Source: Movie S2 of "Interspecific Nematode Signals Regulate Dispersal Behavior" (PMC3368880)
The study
The authors use a behavioural assay on agar plates to test how extracts and small molecules (ascarosides) affect the movement of free-living, insect-parasitic and plant-parasitic nematodes. They score the behaviour of the group rather than of single worms.

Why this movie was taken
It is the water-treated control of the assay, to be compared with juveniles given an extract of infected insect cadavers. About 300 infective juveniles of the insect-parasitic nematode Steinernema feltiae, in about 10 µl of water, were placed on an agar plate, and 2 µl of water was added. According to the methods, filming starts once the liquid has soaked into the agar (about 15 min) and worms can move freely, and lasts 5-10 min, at about 22 °C or under temperature control. Single view of the plate, with no fluorescent marker; the worms appear pale on a brownish background. No clock or scale bar is visible; the frame interval and playback speed are not stated. The reddish patch below the worms is not explained.

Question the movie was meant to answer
How do the juveniles move, individually and as a group, after water treatment?

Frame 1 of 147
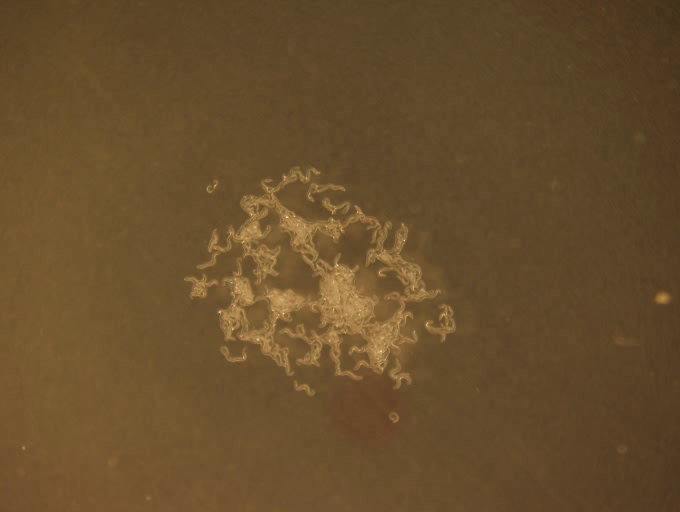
The actors are infective juveniles of Steinernema feltiae, the free-living, non-feeding third stage that leaves a spent insect and seeks a new host, living on stored reserves and carrying symbiotic Xenorhabdus bacteria in the gut. As in other nematodes, longitudinal muscles bend the pressurised body in dorsoventral waves. On agar the worm lies on its side, and a thin water film presses it down, giving the grip that turns waves into crawling. Head sensory neurons, chiefly the amphids, read chemical cues and bias turning and forward runs. Ascarosides in cadaver extract may tell juveniles to disperse; this water control asks what they do without that added signal.

The population is still close to where it was deposited, and the surrounding agar is almost empty. Most juveniles lie in dense clumps linked by strands of touching bodies, with bare agar between. Draining water probably gathered them by capillary pull, although mutual attraction or entanglement could contribute. Many bodies at the margins hold S-shaped bends, the posture of undulation, while a few isolated worms are hooked or curled. One still cannot separate crawling from resting, so the coming frames must show whether individuals move, and whether movement carries the group outward.

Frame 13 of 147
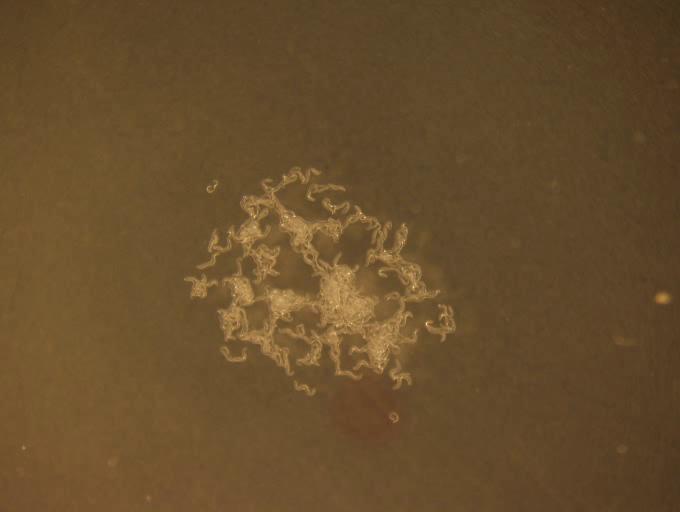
The juveniles flex but do not travel: over this interval the group shows no outward spread, and the clumps and the strands joining them keep their general layout. The clearest activity is at the margin. A worm projecting from the large clump nearest the small detached knot turns its tip outward while the bend behind the tip shifts slightly toward the clump. An isolated worm just outside the margin, on the side of the reddish patch, uncurls the end nearer the patch. In the knot itself, one end stays hooked as it was and a folded end beside it only begins to open. The coiled worm over the reddish patch stays put.

At least some juveniles are therefore alive and able to contract their body-wall muscles, and activity is not confined to worms in contact, since the isolated worm also moves. Most bodies change little. Probably many are in a low-activity state, although surface tension and contact with neighbours could also hold the clumped worms. With no known frame interval, so small a change may simply mean that little time has passed.

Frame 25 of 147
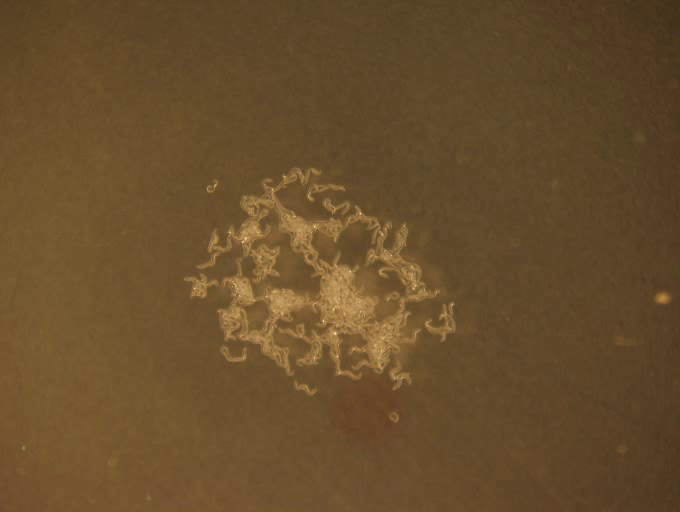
The juveniles continue to flex in place without dispersing. In the small detached knot, two ends side by side now move: the hooked one straightens, and the folded one beside it opens until it stands next to it, its tip starting to bend outward. The isolated worm near the reddish patch keeps uncurling the end nearer the patch, and the bends behind that end have shifted along the body toward its other end. In the worm projecting from the large clump nearest the knot, the main bend has likewise moved from near the free tip toward the clump. Both curled outliers keep nearly the same place and posture.

Bends that shift along the body in order, starting at one end, are what crawling is made of, so in these two worms the motor circuit is probably passing contraction from segment to segment. In other nematodes forward waves start at the head, so the free or uncurling end is probably the head. The waves are slow and gain almost no ground, because locomotor drive is low, because the body slips on the wet agar, or both.

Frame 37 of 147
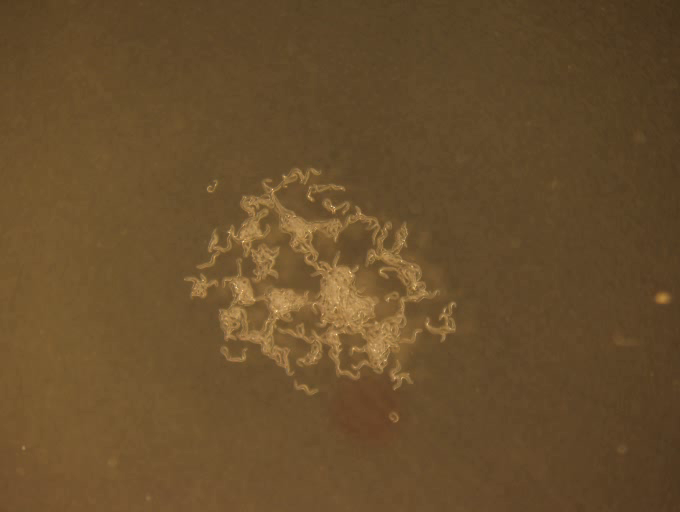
The juveniles again bend without going anywhere, and the group is no wider than before. In the small detached knot the two neighbouring ends do opposite things: the one that had straightened shortens as it draws back toward the knot, while the other lengthens and curves its tip outward into a hook. A free end beside the strand that leads from the large clump near the knot folds in against that strand, so the strand now carries a side loop. An arm of the small cluster nearest the reddish patch swings outward. Both curled outliers hold position, with small changes of posture at most.

The exchange between two ends favours active contraction over a single passive shift as the film drains. In the worm projecting from the large clump and in the isolated worm near the patch, the bends have moved a little further from the tip they started at, so slow undulation continues there. It still yields almost no advance. Probably the motor system works at low drive, though poor grip could also waste the waves, and adhesion to neighbours could hold the knot worms back.

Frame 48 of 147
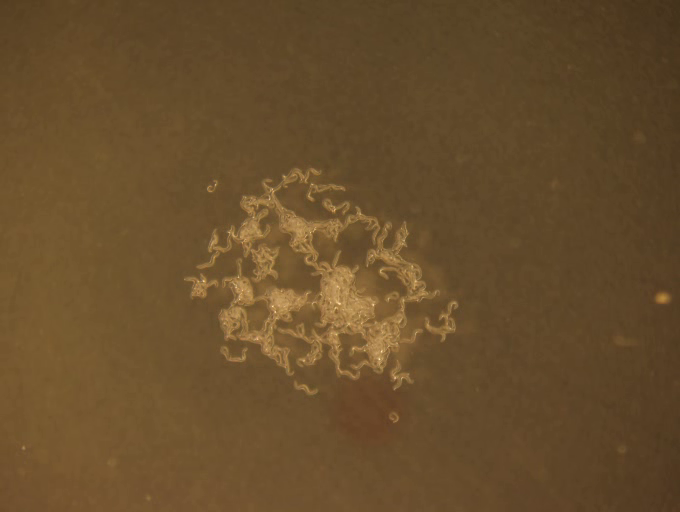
The juveniles remain in the same low-activity state, with local bending but no dispersal about a third of the way through the movie. In the small detached knot, the end that had been drawing back is no longer distinct, and the hooked end reaches further out and forms a wider, rounded hook. On the largest clump, a worm whose free end sticks out into the bare space now exposes slightly more of its body. Loops in the strand above that clump tighten, so the strand shifts in detail while still joining the same clumps. Both curled outliers keep nearly the same place and posture.

Small movements are thus scattered over the group rather than limited to one worm, yet none recruits its neighbours into crawling. The largest-clump worm's slow emergence could be weak crawling, or a push from bodies inside the clump. The juveniles that move probably do so with low drive, while the film and contact with neighbours add resistance; only a stimulus or a comparison with the extract could separate these.

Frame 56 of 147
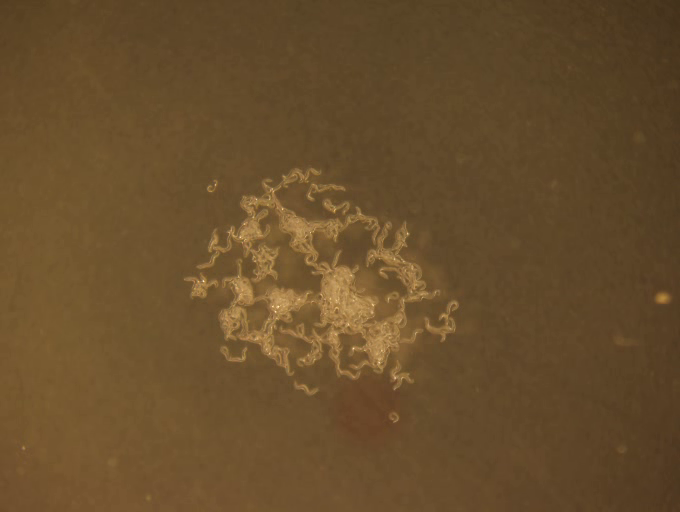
The juveniles stay in the same low-activity state: the group does not spread, and no worm crosses the bare agar. The active worm in the small detached knot curls its hook further inward, so it is still bending. The worm projecting from the large clump nearest the knot changes little over this short interval. The small cluster nearest the reddish patch shows only a minor change in its bends, and both curled outliers nearly hold their posture.

The knot worm is deepening one bend, which fits slow, continuing muscle activity rather than a build-up toward crawling. In other work, S. feltiae is classed as an intermediate forager (PMC5729850), and stored infective juveniles tested without cadaver pheromones stayed where they were placed over a 30-minute assay (PMC7109026). How long these juveniles had been stored is not given. Low locomotor drive therefore remains a plausible explanation here, but a thin water film could also resist movement, and these frames cannot separate the two.

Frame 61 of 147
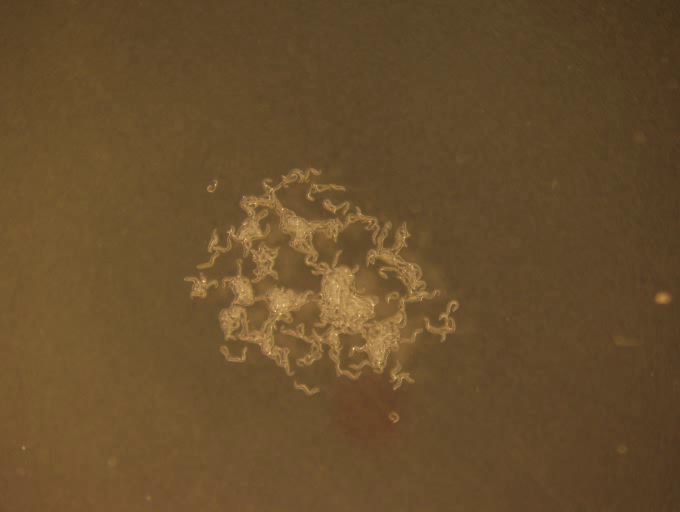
The juveniles nearly hold their postures over this short interval, with no visible crawling or spread. The active worm in the small detached knot keeps its inward-curled hook with only a slight adjustment, and the isolated worms, including both curled outliers, stay where they were. Changes in the bright points on the clumps are no larger than flicker, so they do not show that the worms inside are moving.

The interval is less than half as long as most of the earlier ones, and with movements this slow a near-still picture is expected even if the juveniles keep bending at the same rate. It is therefore weak evidence for a true pause. A hooked posture does not by itself show continuing muscle contraction either: weak muscle tone could hold it, but so could the grip of the water film on a relaxed body. Low locomotor drive after water treatment remains probable, though so few frames cannot distinguish resting worms from ones held by the film or unable to move.

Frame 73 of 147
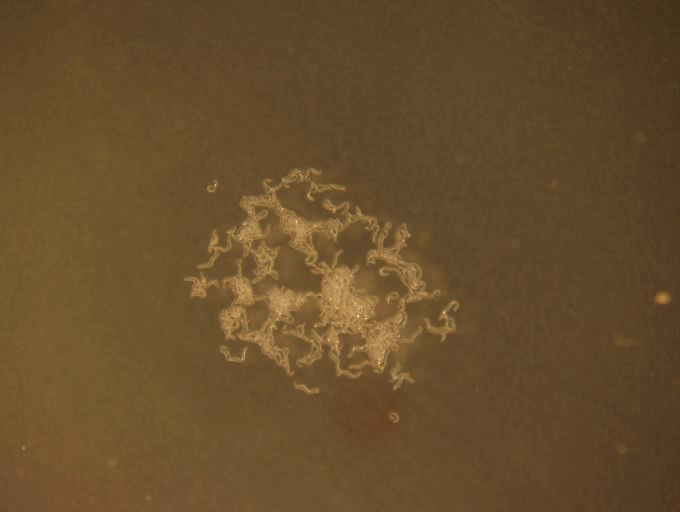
The juveniles remain slow, but several keep changing shape. In the small detached knot the active worm leans its arm over, and its rounded hook becomes a narrower one with a straighter shaft, while the base of the knot stays put. In the worm projecting from the large clump nearest the knot, the earlier bends flatten and a new bend appears at the free tip. An arm of the small cluster nearest the reddish patch now reaches further outward. Both curled outliers keep their place and nearly their posture. No worm crosses bare agar, so halfway through the movie the group has not dispersed.

A fresh bend at the tip, after the last one has moved back along the body, is what a second undulation cycle looks like. At least this worm therefore has a repeating, tip-to-clump wave, and the question is why it gains so little ground. Slow, weak waves that slip on the wet agar would explain that, and so could attachment at the clump end. Most other bodies change too little to tell rest from restraint.

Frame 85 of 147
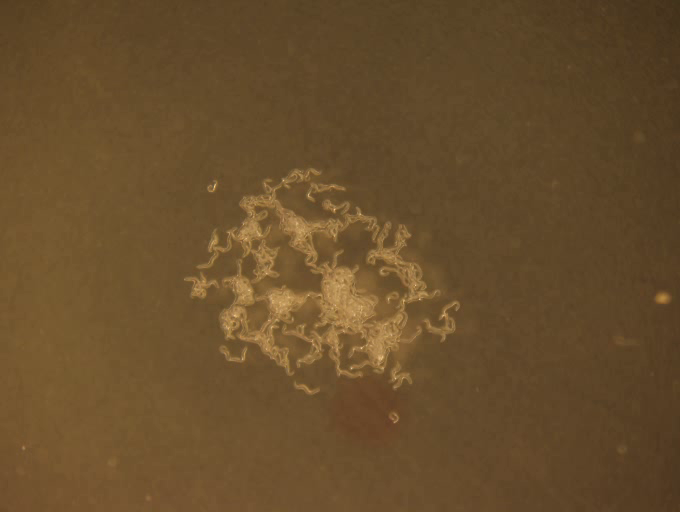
The juveniles remain in the same low-activity state, with no outward spread and no worm crossing bare agar. The worm in the small detached knot tilts its arm further over and adds a bend near the base, so the arm looks more sinuous; the knot stays anchored. The hooked outlier on the far side of the group from the knot also moves: its straighter part draws in toward its curled end. The worm projecting from the large clump nearest the knot holds its new bend near the tip, and the cluster arm nearest the reddish patch begins to swing back.

The outlier touches no other worm, so its slow curling shows that isolated juveniles are not all at rest, even though it makes no progress. The knot worm's body-wall muscles are now bending more than one region at once, as crawling requires. Weak locomotor drive remains likely, and in the knot the neighbours or the water film could also be cancelling thrust.

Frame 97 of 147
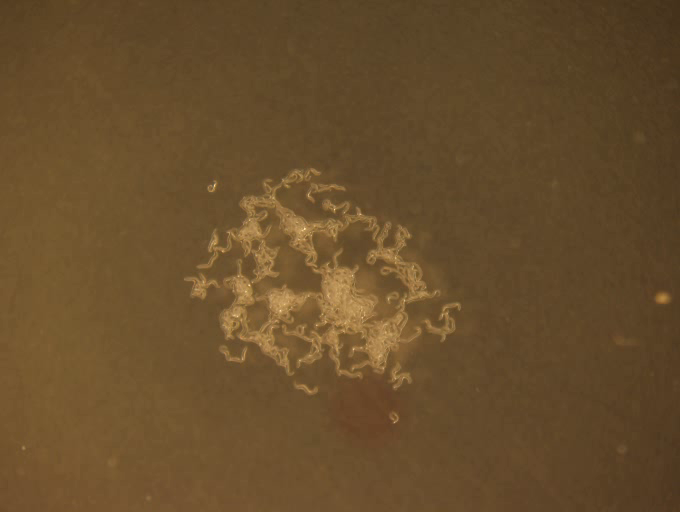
The juveniles are still flexing without travelling: two-thirds of the way through the movie, no worm has crossed bare agar and the group is no wider. In the small detached knot, the active worm's arm swings on until it lies across the knot rather than pointing away from it; the bend at its base sharpens while the hook at its tip grows smaller. The isolated worm near the reddish patch starts to curl the end nearer the patch again, and the hooked outlier opposite the knot draws in further. The worm projecting from the large clump nearest the knot bends its tip back more strongly.

The knot worm has not returned to its earlier hook: its base bend deepens as its tip bend weakens, so its posture keeps progressing. In the isolated worm a second curl at the end where the first wave began suggests a new cycle of undulation. These worms probably have a working but slow motor rhythm, whose thrust is lost to slip or to attachment.

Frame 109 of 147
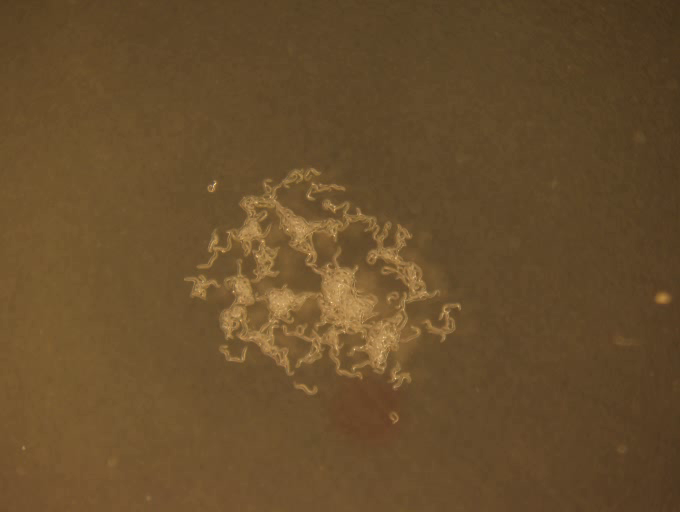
The juveniles stay in the same slow state, and nearly three-quarters of the way through the movie none has crossed bare agar. The plainest change is in the worm projecting from the large clump nearest the knot, which bends its free end right back into a hook as the part of its body nearer the clump straightens. The hooked outlier opposite the knot has almost closed its body into a ring. In the knot, the active worm keeps its arm lying across and only shortens the hook at its tip. On the strand above the largest clump, the last loose ends fold in, leaving a smoother band of bodies.

Local bending is therefore not confined to the knot, and it continues in a worm with no neighbour. The hook in the projecting worm is the bend that arose at its tip, now larger and further from the end, so the wave is still advancing along the body. Low drive without an added dispersal signal remains probable; slip and restraint by the water film or by neighbours are still possible.

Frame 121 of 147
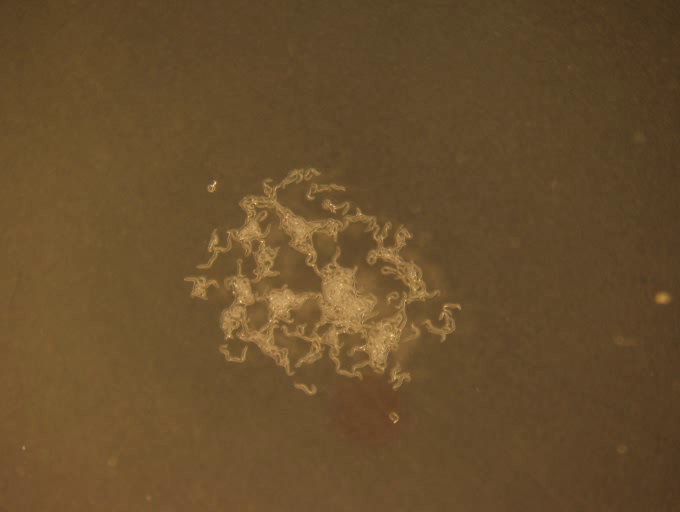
The juveniles are neither dispersing nor drawing closer together: more than four-fifths of the way through the movie, the group covers the same area and the main clumps keep their arrangement. In the small detached knot, the active worm folds the base of its arm into a hairpin, and a stretch of body below that bend comes into view. The isolated worm near the reddish patch curls one end up strongly, and the hooked outlier opposite the knot has closed into a ring with a short stub. In the worm projecting from the large clump, the strong bend moves further from the tip.

The lack of further gathering suggests that whatever formed the clumps, probably capillary pull from the draining drop, had largely finished before filming. If mutual attraction is acting, it is not drawing the isolated worms back toward the group. The juveniles that can be followed are bending, so the lack of net movement here is not simple immobility: undulation is slow and buys almost no distance.

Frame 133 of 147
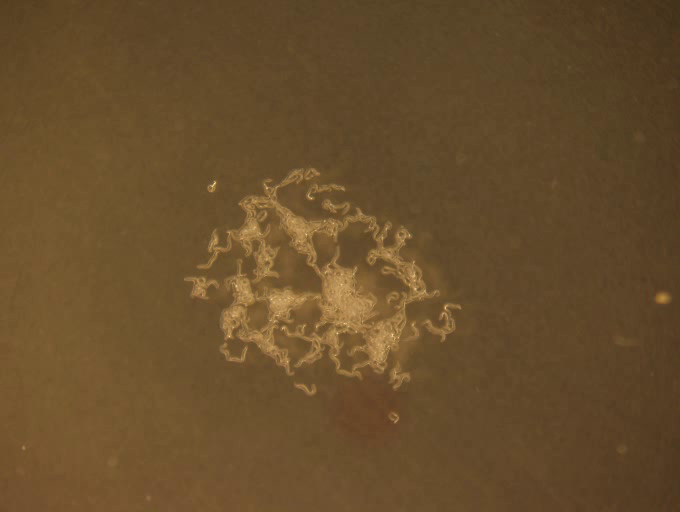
The juveniles still gain no ground as a group, and with about a tenth of the movie left none has crossed bare agar. The worm projecting from the large clump nearest the knot is changing most usefully: its strong bend has moved toward its rear, an opposite bend has formed at the tip, and its thin rear end, which met the clump earlier, now appears to lie just clear of it. In the knot, the active worm unfolds the hook at its tip while keeping the sharp bend at the base. The isolated worm near the reddish patch deepens its curl, and the ring-shaped outlier holds.

Alternating bends that follow one another from tip to rear are the pattern of forward crawling, and the small gap at the rear may mean that this worm has begun to pull free, although the clump's own edge could have drawn back from it. The shift is only a small fraction of a body length. Added water has thus not abolished the crawling pattern, but it has not set off dispersal within the time filmed so far.

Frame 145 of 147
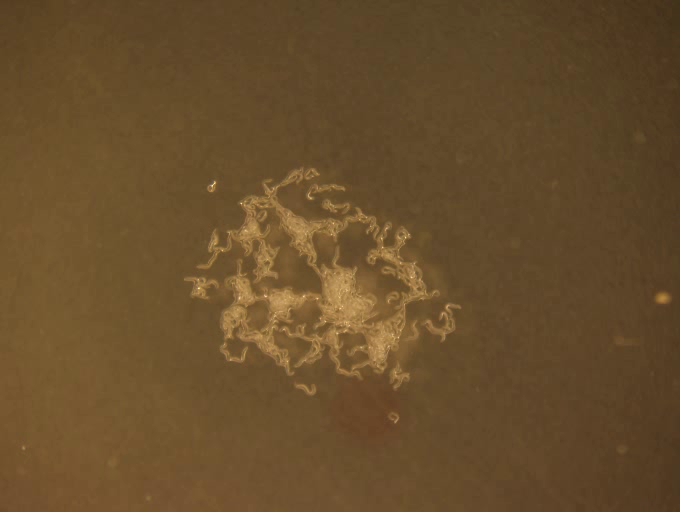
The juveniles finish the movie as they have spent it, bending slowly with no dispersal: the clumps keep their places and no worm has crossed bare agar. The worm in the small detached knot now holds a Z shape, its tip straight and its base sharply bent. The bends of the worm projecting from the large clump have moved a little further toward its rear, and the isolated worm near the reddish patch stays strongly curled at one end. A strand on the knot side of the group has straightened, as if drawn tight. Both curled outliers keep their places.

Taken together, the movie shows that some juveniles do send bends along the body in order, yet these waves are slow and move the worms hardly at all. Probably water alone gives the motor circuit too little drive for effective forward runs, which would spare stored lipid. Slip on the wet agar, the grip of the film and contact with neighbours remain alternatives. If extract-treated juveniles crawl away under the same conditions, restraint would become a weaker explanation and a chemical trigger a stronger one.

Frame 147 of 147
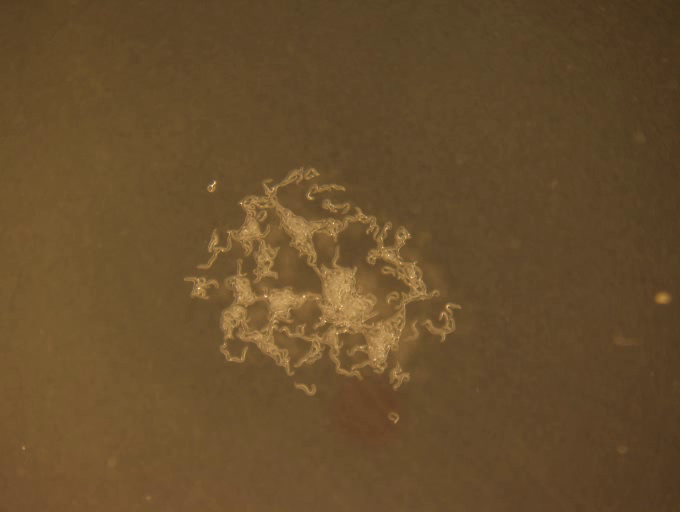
The juveniles did not visibly change over these last two frames: the worm in the small detached knot keeps its Z shape, both curled outliers hold their posture, and the clumps and the strands joining them stay as they were. So short a span cannot tell a resting worm from a slowly bending one, so it adds little beyond showing no late burst of movement before filming ends.

For the question the movie was made to answer, individual juveniles after water treatment bend slowly, and at least two that can be followed pass bends along the body without real progress, while the group neither disperses nor gathers further. Low locomotor drive without a dispersal cue remains the probable cause, with slip, film grip and contact between neighbours unexcluded. Because most worms lie inside clumps and cannot be followed, this control does not show that they could all have crawled; the extract-treated juveniles would have to show that.

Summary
Infective juveniles of *Steinernema feltiae* crawl when body-wall muscles send bending waves along the body and the thin water film supplies grip. Sensory neurons, chiefly the amphids, can bias this movement. Here, about 300 water-treated juveniles bent slowly but did not disperse. Elapsed times are unknown, so I use frame numbers.

At frame 1 they already lay in clumps joined by strands, probably gathered by draining water. In the small detached knot, one end straightened and drew back (frames 13-48) while another unfolded, hooked (frames 25-61), swung over (frames 61-97) and ended as a Z (frames 121-147). A worm projecting from the large clump nearest the knot, and an isolated worm near the reddish patch, passed bends from one end toward the other, each starting a second cycle after roughly 110 frames. The hooked outlier opposite the knot closed into a ring (frames 73-121). Strands tightened and smoothed. The area spanned by the group stayed within about 1% of its starting value. Low locomotor drive is probable; slip and film grip remain possible.

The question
After water treatment, individual juveniles undulate slowly, mostly in place, and the group neither disperses nor gathers noticeably. Frames 1, 48, 73, 121 and 147 show nearly the same outline, with no worm crossing the surrounding agar.

The movie answers the group question clearly for the filmed period, but the individual question only partly, because worms inside clumps cannot be followed and speeds cannot be calculated. In the paired extract movie, juveniles already cover about twice the area at its first frame, if the magnification is the same, and that area grows by about 8%. If both movies play at the same rate, the extract-treated group also rearranges far faster: its image correlation over 12 frames falls to about 0.47, against 0.95 here. In other work, stored *S. feltiae* juveniles likewise stayed put without cadaver pheromones and dispersed at once with extract (PMC7109026). This favours low drive over an agar surface that prevents crawling, although the clumping here could still hold worms back.

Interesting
1. Bends travel along the body without carrying the worm forward (projecting worm, frames 1-145; isolated worm, frames 1-50 most clearly). The motor pattern is therefore present, but too slow or too poorly gripped to propel. I am confident that the bends travel, and less sure which cause dominates. Filming single worms at a known frame rate on agar of different moisture would separate slow rhythm from slip.

2. The isolated worm keeps one end almost fixed while the other uncurls (frames 1-73) and curls again (frames 97-145), and the outlier curls up without contact. Neighbours therefore need not be what prevents crawling. I am fairly confident. Gentle touch, or adding extract to isolated worms, would test whether drive is the limit.

3. The clumps persist while their margins and strands rearrange. Capillary forces, entanglement or mutual attraction could maintain them. I am confident they persist but unsure why. Comparing live with freshly killed juveniles, and varying density and film thickness, would separate passive from active causes; testing worm-conditioned water would probe for a chemical signal.

